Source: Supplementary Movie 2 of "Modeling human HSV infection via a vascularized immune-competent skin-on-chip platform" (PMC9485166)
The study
The authors build a skin-on-chip from primary human skin cells. It has an epidermis of keratinocytes over a collagen gel (7.5 mg/ml) holding dermal fibroblasts, with a moulded network of microchannels (about 100 µm in diameter) that is normally lined with human dermal microvascular endothelial cells. They use it to study herpes simplex virus infection, immune cells and drug delivery.

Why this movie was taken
It is part of testing the channel network with a fluorescent tracer. This device was made without the endothelial cells, as the comparison for a device with them (Supplementary Movie 1). Green is FITC-Dextran (40 kDa), a soluble tracer perfused through the channels; no cells are labelled. Single panel, live fluorescence microscopy. The methods give perfusion at about 5 µl/min for 20 min and one image per second; no clock or scale bar is visible in the frames checked, so the exact timing of this file is not confirmed.

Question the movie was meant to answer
When the channels have no endothelial lining, how is the tracer distributed between the channels and the surrounding collagen over time?

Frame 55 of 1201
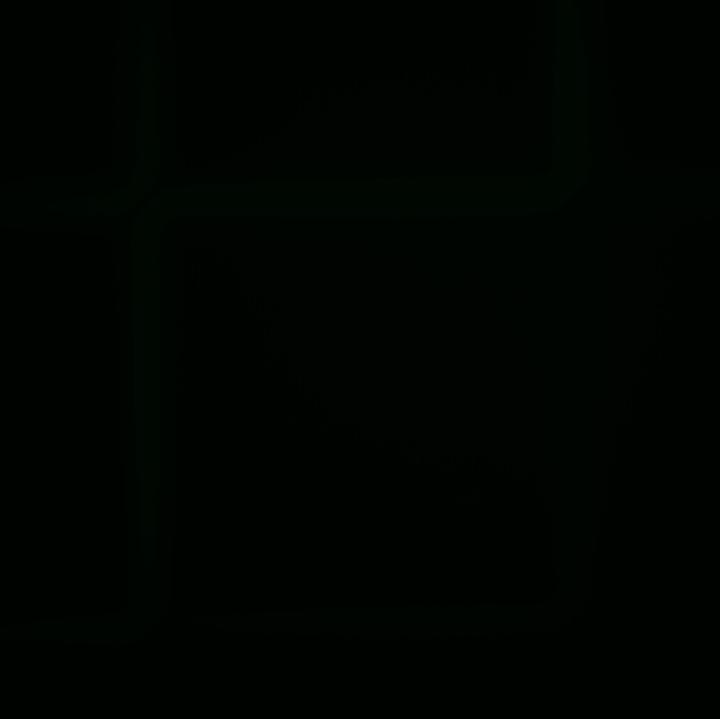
The system is the dermal half of a skin-on-chip: a dense collagen gel moulded around a grid of microchannels that stand in for dermal capillaries. In skin, endothelial cells line such vessels, and their junctions and glycocalyx restrict how fast macromolecules cross the wall. Here that lining is absent, so only the porous collagen separates the lumen from the interstitium, and any cells in the gel are unlabelled. The 40 kDa FITC-dextran, a few nanometres across, should be small enough to enter collagen pores by diffusion and pressure-driven seepage. The experiment asks how quickly it does so.

Dextran has only just arrived: three frames ago the channels were empty, and the tracer is still so dilute that only strong brightening reveals it. Perfusion carries it in fast but unevenly. One connected route, down one channel, around a corner, along the upper cross-channel and around the next crossing, is already filled, while the arms beyond the lower cross-channel are empty. Along that lower channel the tracer thins to a point short of the next crossing, so flow probably runs diagonally across the grid, away from the first-filled corner. At one crossing a thin dark line separates two tracer-bearing streams, probably laminar flows that turn without mixing.

The faint haze in the collagen near that corner is no evidence of escape. Much the same patch was there before any dextran arrived, so it is largely background that marks where illumination is strongest.

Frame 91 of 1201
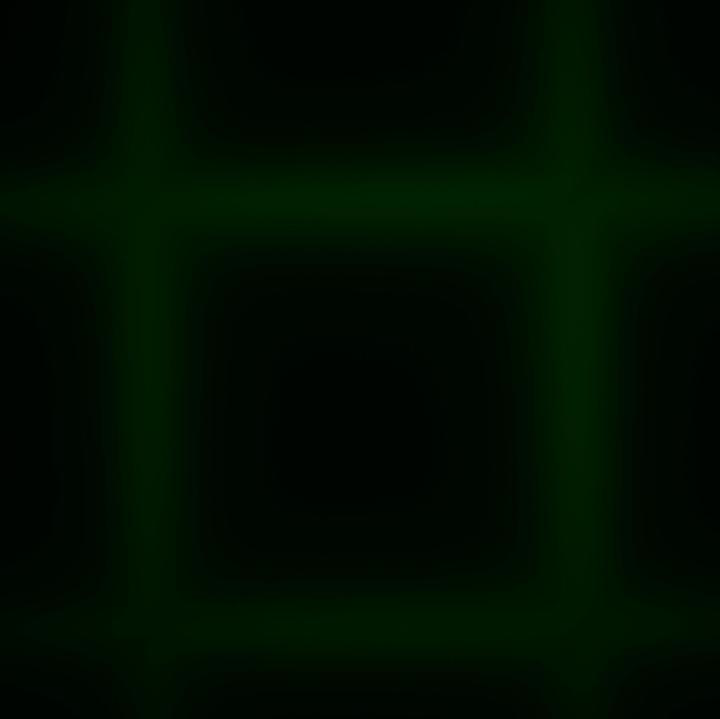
Dextran has now reached every branch of the grid in view; the lower arms were the last to appear, as expected if flow runs diagonally across the grid from the first-filled corner. Perfusion is delivering it faster than the collagen can drain it, so lumen signal rises severalfold while the middle of each collagen island stays nearly dark. The branch below the brighter crossing, weak before, has caught up with the first-filled route, while the outermost arms of the lower cross-channel still look dim. The dark line between streams has faded at the first crossing but shows at others during this interval, so the streams probably continue to turn side by side without mixing.

Dextran is probably also entering the bare collagen. The signal band over each channel broadens from roughly one lumen width to more than one and a half, measured at half its own height. Out-of-focus light grows as lumens brighten, but a fixed blur would leave that width unchanged. At one frame per second, free diffusion of a 40 kDa dextran would cover several tens of micrometres in this interval, so such a fringe is plausible. The island core holds only about 8% of the lumen signal, no larger a share than at first filling, so there blur alone can explain what is seen.

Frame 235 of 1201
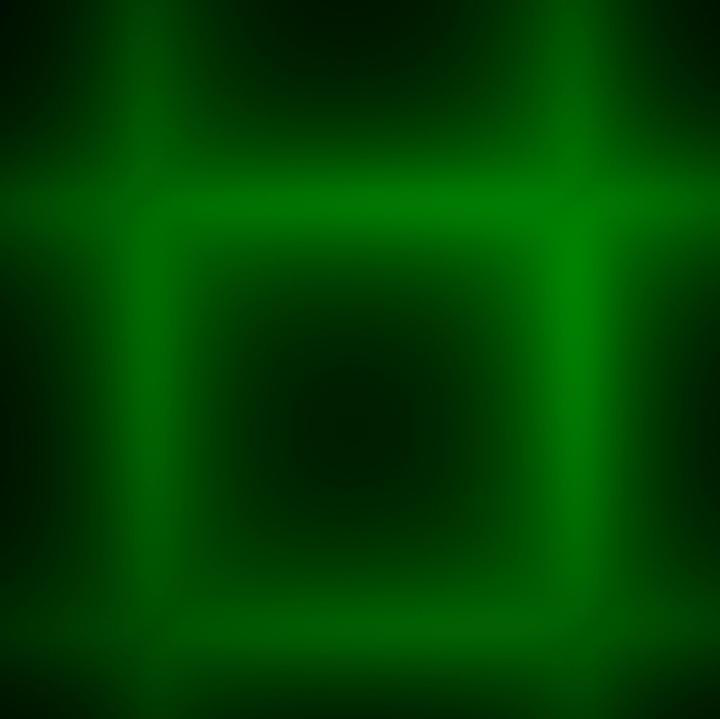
Dextran is now very probably entering the unlined collagen, moving from the lumens toward the island centre. The channel signal rises steadily, about fourfold, so perfusion is still raising the tracer concentration; dextran accumulating in gel above and below the channels may add to it. Meanwhile the fringes widen, the channel walls lose definition, and the dark island contracts to a rounded core that is no longer quite black. The core climbs from about 8% to about 27% of the lumen signal, which a fixed blur could not produce.

The core lies farthest from all four supplying channels and lags most, as diffusive spread predicts, but it fills sooner than simple diffusion should allow. If the lumens are 100 µm wide and frames one second apart, the core is some 350 to 500 µm from the nearest wall, whereas free diffusion covers roughly 100 µm in this interval. Slow pressure-driven seepage, or out-of-focus light from dextran spreading above and below the channels, therefore probably contributes.

At several crossings a faint diagonal line still parts two streams, so the perfused fluid apparently goes on turning corners without fully mixing. Outer segments are dim on every side, so much of the apparent lag in the lower outer arms reflects uneven illumination.

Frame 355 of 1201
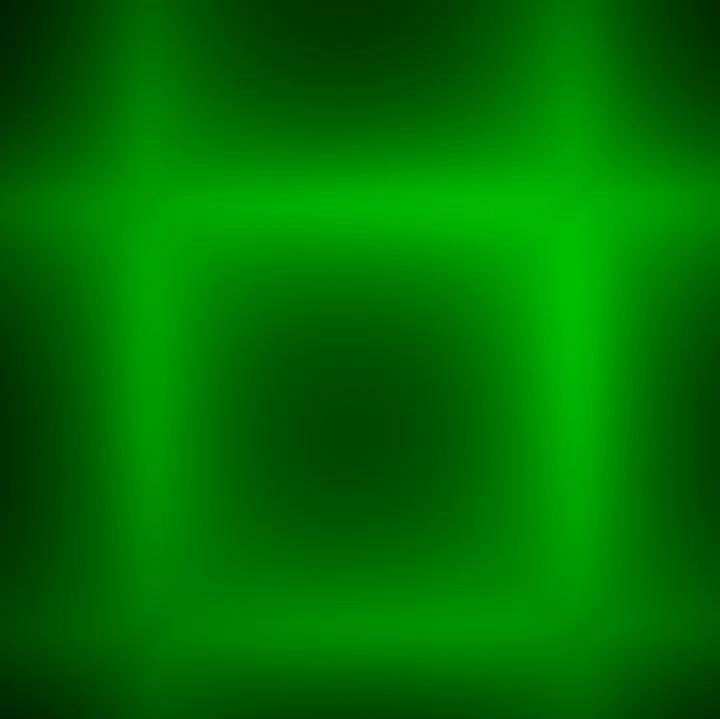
Dextran is now filling the collagen faster, in proportion, than it is filling the lumens. The core of the gel island brightens steadily, by roughly two and a half times, while the channels gain only about half again. Blur from the channels alone would keep the two in step, so this catching-up is strong further evidence that tracer is crossing the unlined walls, provided display brightness tracks signal roughly linearly.

No sharp front advances through the gel. The island fills as a smooth gradient that becomes relatively shallower, the form expected of diffusive spread. The pace is another matter: if frames are one second apart and lumens 100 µm wide, the core gains more than free diffusion of a molecule this size should deliver so soon. Gentle seepage that blurs as it spreads, or dextran gathering outside the focal plane, could make up the difference. Collagen outside the grid square brightens as well, so tracer is probably escaping along every branch.

The lumens remain brightest and still climb without a plateau, so perfusion keeps replacing what leaks away and maintains the gradient driving dextran outward. The gel is still well short of equilibrium.

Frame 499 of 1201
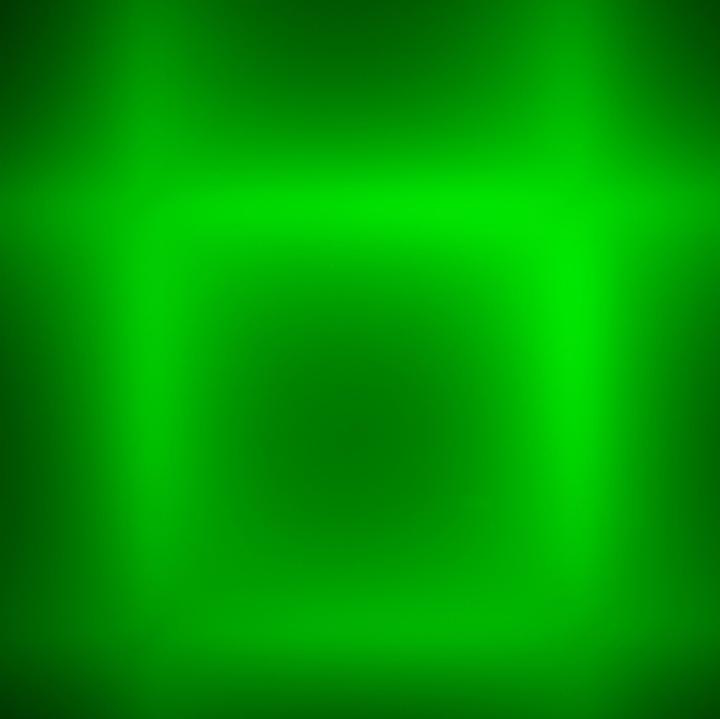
Dextran is still loading the collagen, and the core of the gel island now brightens by about as much as the lumens do. The core gains roughly 1.7-fold, while the most strongly filled channels gain about a quarter and climb more slowly than before. The core thus rises from roughly two-fifths to about half of the peak channel signal.

The lumens are probably nearing the concentration of the perfused solution, though compression near the top of the display range could mimic this slowing. The collagen behaves like a reservoir following its source with a lag: diffusion takes time to bridge the distance, so the centre keeps rising as lumen supply eases. The lumen-to-core difference has scarcely shrunk, so the outward drive persists.

The least-filled gel sits slightly off-centre, away from the two brightest channels. Uneven illumination, already strongest toward that corner before any tracer arrived, probably explains most of this, because the gel at the four corners of the island is brightening along nearly the same course. The weaker lower channel stands out less from the adjacent gel, so without endothelium the tracer is poorly confined.

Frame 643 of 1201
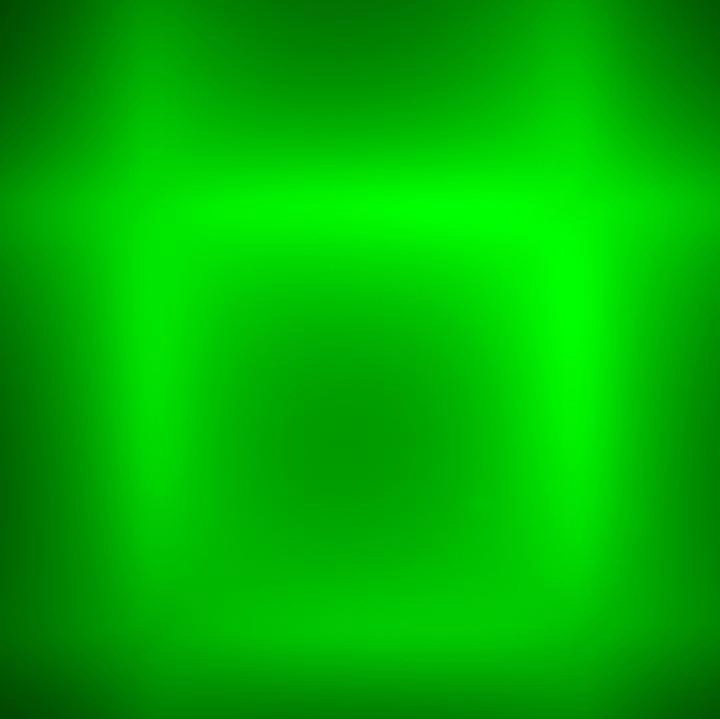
Dextran is still accumulating in the unlined collagen, but loading is slowing. The core of the gel island gains nearly 30%, after gaining roughly 1.7-fold over the previous interval of equal length. Gel outside the grid square, which is dimmer, gains about as much in proportion, so tracer is filling the collagen on both sides of the channels.

The strongest channels now reach the display limit, so their plateau cannot be read as lumens matching the perfused solution. The weaker side channel is a better reference: it still rises by about a seventh, and the core climbs from just over three-fifths to about seven-tenths of its signal.

The core rises slightly more than that lumen even in absolute terms, so the difference between them shrinks by about a tenth and the outward drive begins to ease. Probably the gel tracks its supply with a lag, while dextran spreading above and below the focal plane adds light everywhere, including over the lumens. Some of the lumen rise I attributed to perfusion may therefore be loaded collagen.

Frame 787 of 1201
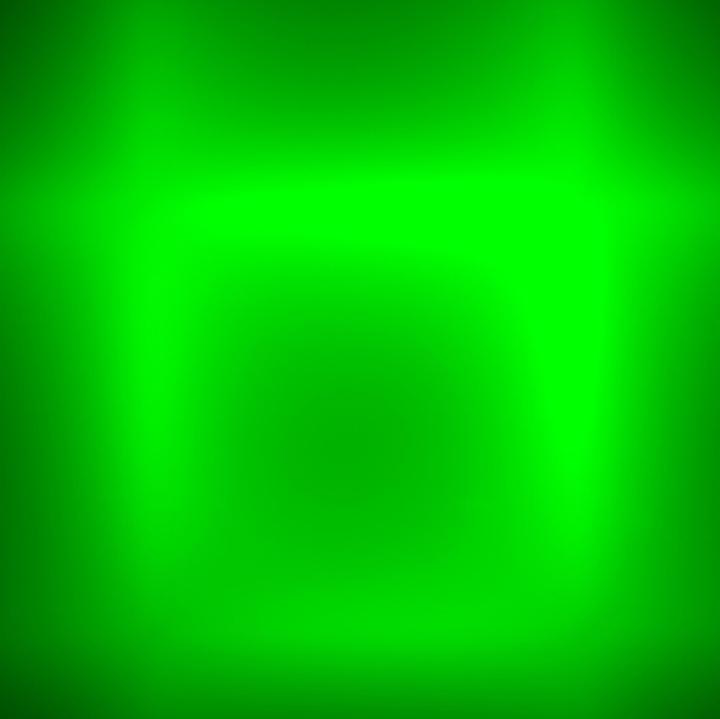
Dextran keeps loading the bare collagen, but the gel is settling into a slower approach to its supply. The island core brightens smoothly by about 15%, after nearly 30% over the previous equal interval, and gel outside the grid square gains similarly. The weaker side channel is now nearing the display limit, so the lower cross-channel is the safer reference: it gains about a tenth, and the core edges up from just under to just over four-fifths of its signal.

The saturated zone widens most into the gel where the two brightest channels meet. Illumination is strongest near that corner, so the display limit is reached there first; the zone's edge is a threshold crossed by a rising gradient, neither a front of dextran nor evidence that this corner fills sooner than the others.

In hydrodynamic size this dextran resembles albumin, which continuous endothelium largely retains over such times. Bare collagen offers no comparable barrier, so the remaining gradient probably reflects distance and continued perfusion.

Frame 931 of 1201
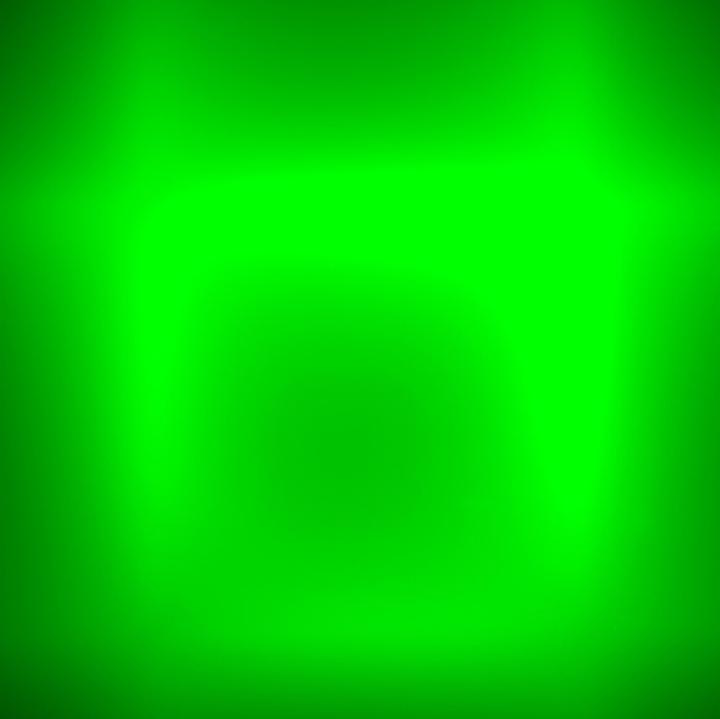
Dextran is still accumulating in the unlined collagen, but each equal interval now adds less. The island core brightens by just over 9%, compared with about 15% before, and the gel beyond the upper cross-channel gains similarly. The lower cross-channel, still below the display limit, gains only about a twentieth, so the core edges from just over four-fifths to about six-sevenths of its signal. This slow convergence fits diffusive spread into gel whose driving gradient is shrinking, though blurred light from above and below the focal plane also flattens the apparent contrast.

The core remains brighter than the gel outside the square, as it has for some time, probably because four lumens supply it while the outer gel in view is nearer the dimly lit edges and may have fewer close sources. In living skin, lymphatics would carry off escaped macromolecules; this gel has no such vessels described, so leaked tracer probably just builds up. Neither the core nor the lower channel has reached a plateau.

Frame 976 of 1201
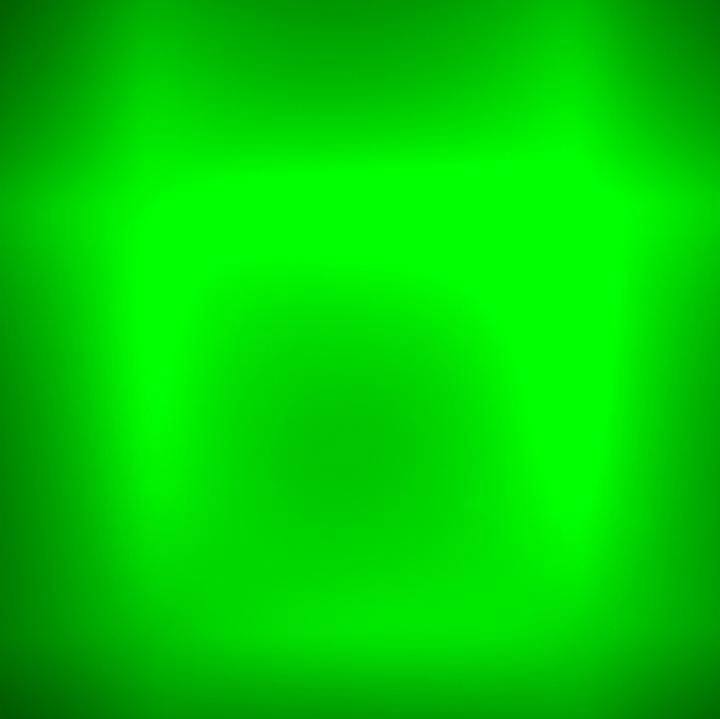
Little changed in this shorter interval: dextran is still loading the unlined collagen slowly. The island core brightens by only a few percent, about what the previous interval's rate predicts for this many frames, and the saturated zone creeps slightly farther into the gel beside the two strongest channels. The lower cross-channel gains no more than the core, so their ratio is essentially unchanged.

The rise is smooth, and the shape of the gradient is preserved. Perfusion is therefore probably uninterrupted, and the gel shows no sign of a sudden tear or new leak path, either of which should give an abrupt or local change. Dextran is largely inert and is generally expected to bind collagen little, so the gel is probably filling with freely mobile tracer rather than trapping it. Washing the lumens with tracer-free medium would test that; continued loading cannot.

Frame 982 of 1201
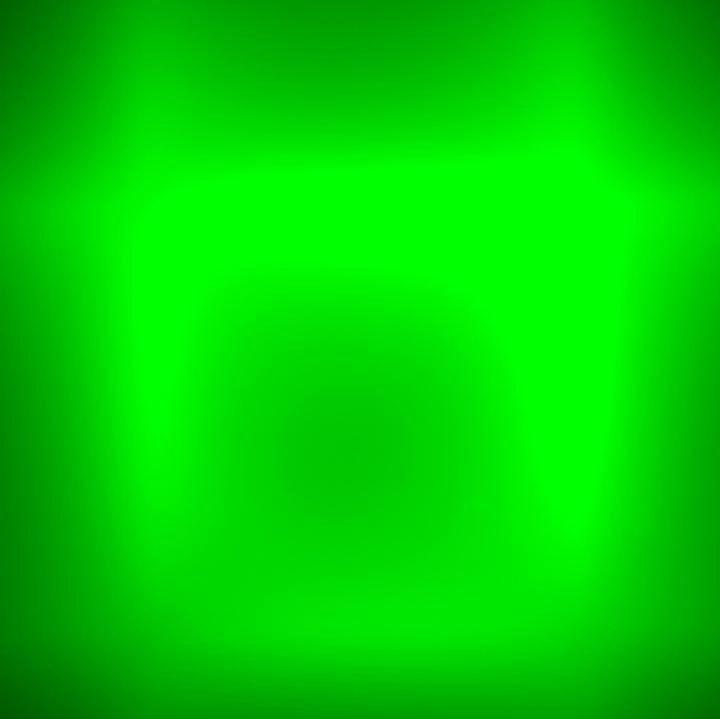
The dextran distribution did not visibly change over these six frames: the lumens, the island core and the gradient between them look the same. At the recent loading rate, the core would gain well under one percent in this time, too little to see. The recording goes completely black for a moment in between, losing even the faint background that was present before any tracer arrived, so this is almost certainly a blank frame and not an event in the gel: dextran spread through hundreds of micrometres of collagen could not leave and return in the same pattern within seconds.

The gel holds its tracer by distance, not by a barrier. Each molecule diffuses freely, but crossing from lumen to core takes minutes, so the loaded collagen buffers brief changes in supply. For that reason, the smooth rise I cited earlier argues against a long perfusion stop or a large new leak, but could not rule out a pause of a few seconds.

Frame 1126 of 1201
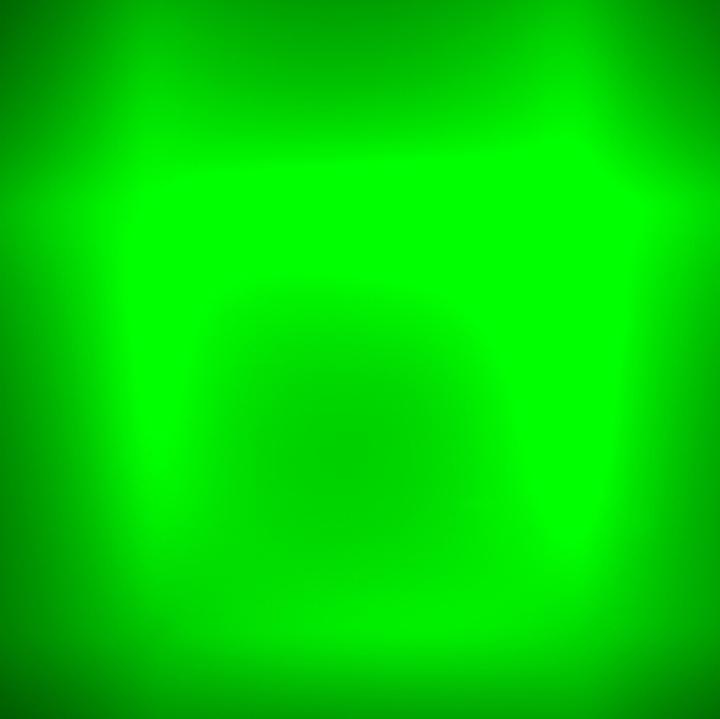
Dextran is still loading the unlined collagen, and the rate has dropped again. The island core brightens smoothly by roughly 5%, after just over 9% over the earlier interval of equal length, while the lower cross-channel gains only about 3%. The core therefore creeps closer to its supply but remains the least-filled part of the island. The steady rise after the momentary blackout also supports my reading of that as a blank frame.

The core sits between four supplying lumens, so in-plane diffusion alone should eventually bring it up to their level. It may still lag because dextran also spreads into the deeper and shallower collagen, which acts as a sink until it fills; dimmer light there than near the brightest corner could exaggerate the dip.

Here the gel itself sets the pace of delivery. With an intact endothelium, crossing the vessel wall would probably be the slow step; this movie alone cannot measure how much an endothelium would restrict dextran.

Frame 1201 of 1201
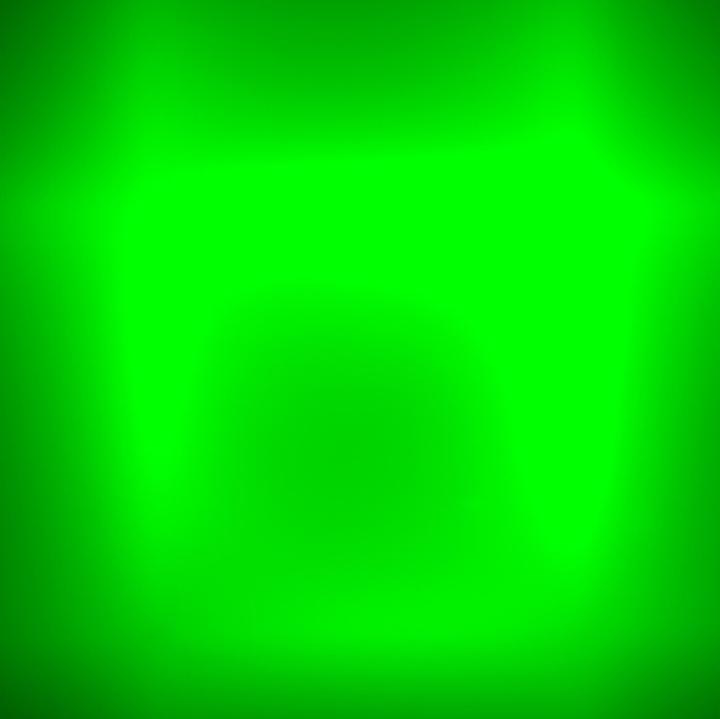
Dextran is still loading the unlined collagen at the end of the recording, but only barely: the island core gains about 1.5%, somewhat less than the recent slow rate would give, and the saturated zone creeps marginally deeper into the gel. The lower cross-channel gains almost as much, and a shallow dip in the core persists at nearly nine-tenths of that channel's signal, so the gel is near its supply but not at equilibrium.

Over the whole movie, dextran first outlined the channels, then spread smoothly until the gel held much of the lumen signal. If frames are one second apart, this took about 19 minutes from its arrival. The smooth form fits diffusive spread, but the early filling was probably too fast for it alone: with 100 µm lumens, the core's rise would need a mobility at least twice that of albumin, a molecule of similar size, in free buffer (about 65 µm²/s, PMC8830689). Seepage through the bare walls, light from dextran outside the focal plane, or an error in the assumed scale or timing could account for the excess. The slow tail probably reflects spread above and below the channels.

Bare channels therefore deliver the tracer but do not confine it. Whether endothelial cells restore that barrier needs the lined device, and display saturation prevents a permeability estimate from this movie.

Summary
The chip carries solutes through a moulded grid of microchannels, a stand-in for dermal capillaries, and releases them into collagen. Without endothelium, the collagen itself is the lumen wall. Assuming one frame per second, the channels stayed empty until FITC-dextran arrived at just under 1 min (first seen at frame 55), filling some routes first; it reached every branch in view within about ten more seconds, apparently flowing diagonally across the grid. By 1.5 min (frame 91) the bands over the lumens had broadened while the island core stayed nearly dark. Dextran then spread into the gel: by 6 min (frame 355) the core had about two-fifths of the peak channel signal and was brightening proportionally faster than the lumens. By 13 min (frame 787) it had just over four-fifths of the signal in the lower cross-channel, the safer reference once the strongest channels saturated. Loading then slowed, and a shallow dip remained in the core, at nearly nine-tenths, at 20 min (frame 1201). The smooth gradients and decelerating approach look diffusive, but the early pace is probably too fast for free diffusion alone, so seepage or out-of-focus tracer probably contributes.

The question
Without endothelium, the tracer is concentrated in the channels only at first; it then spreads progressively into the surrounding collagen, which approaches the channel signal without fully equalising within the recording. The movie answers this clearly in qualitative terms. Frame 91 shows filled lumens around nearly dark gel, frame 355 shows the core catching up, and frames 787 to 1201 show extensive filling that slows. It answers only partly in quantitative terms: saturation from about frame 625, out-of-focus light, uneven illumination and unconfirmed timing prevent a reliable permeability value. In the companion movie of the lined device, the lumens keep sharp edges and the island core stays black throughout its 181 frames, as expected if endothelium retains the tracer. That recording begins with the channels already full, its timing is unconfirmed and its black level is clipped, so the barrier's strength still needs matched settings.

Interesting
First, between frames 91 and 355 the core rises from about 8% to over two-fifths of the mean lumen signal, roughly 350 to 500 µm from the nearest walls if the lumens are 100 µm wide. A planar diffusion model fits the shape of this rise but needs about 150 to 290 µm²/s, against about 65 µm²/s for similarly sized albumin in buffer (PMC8830689). Pressure-driven seepage through bare collagen could explain the excess, but so could out-of-focus light or a wrong scale or frame rate. Confidence is low to moderate; stopping flow, or changing its pressure, under confocal imaging would test it.

Second, at frame 55 a dark line separates two tracer-bearing streams at one crossing, and similar faint diagonal lines recur at several crossings to at least frame 355 and in the lined device. Flows therefore probably turn there without mixing, and drugs or immune cells might reach branches unequally. Confidence is moderate; tracking beads, or perfusing each inlet with a different dye, would test it.

Third, the core still lags its four supplying lumens at the end. Dextran lost to deeper and shallower collagen could act as a sink, so real tissue depth may limit delivery. Confidence is moderate, because unequal illumination, already visible before the tracer arrived, could contribute. Unsaturated volumetric imaging with a flat-field correction, compared with a diffusion model and different dextran sizes, would test it.

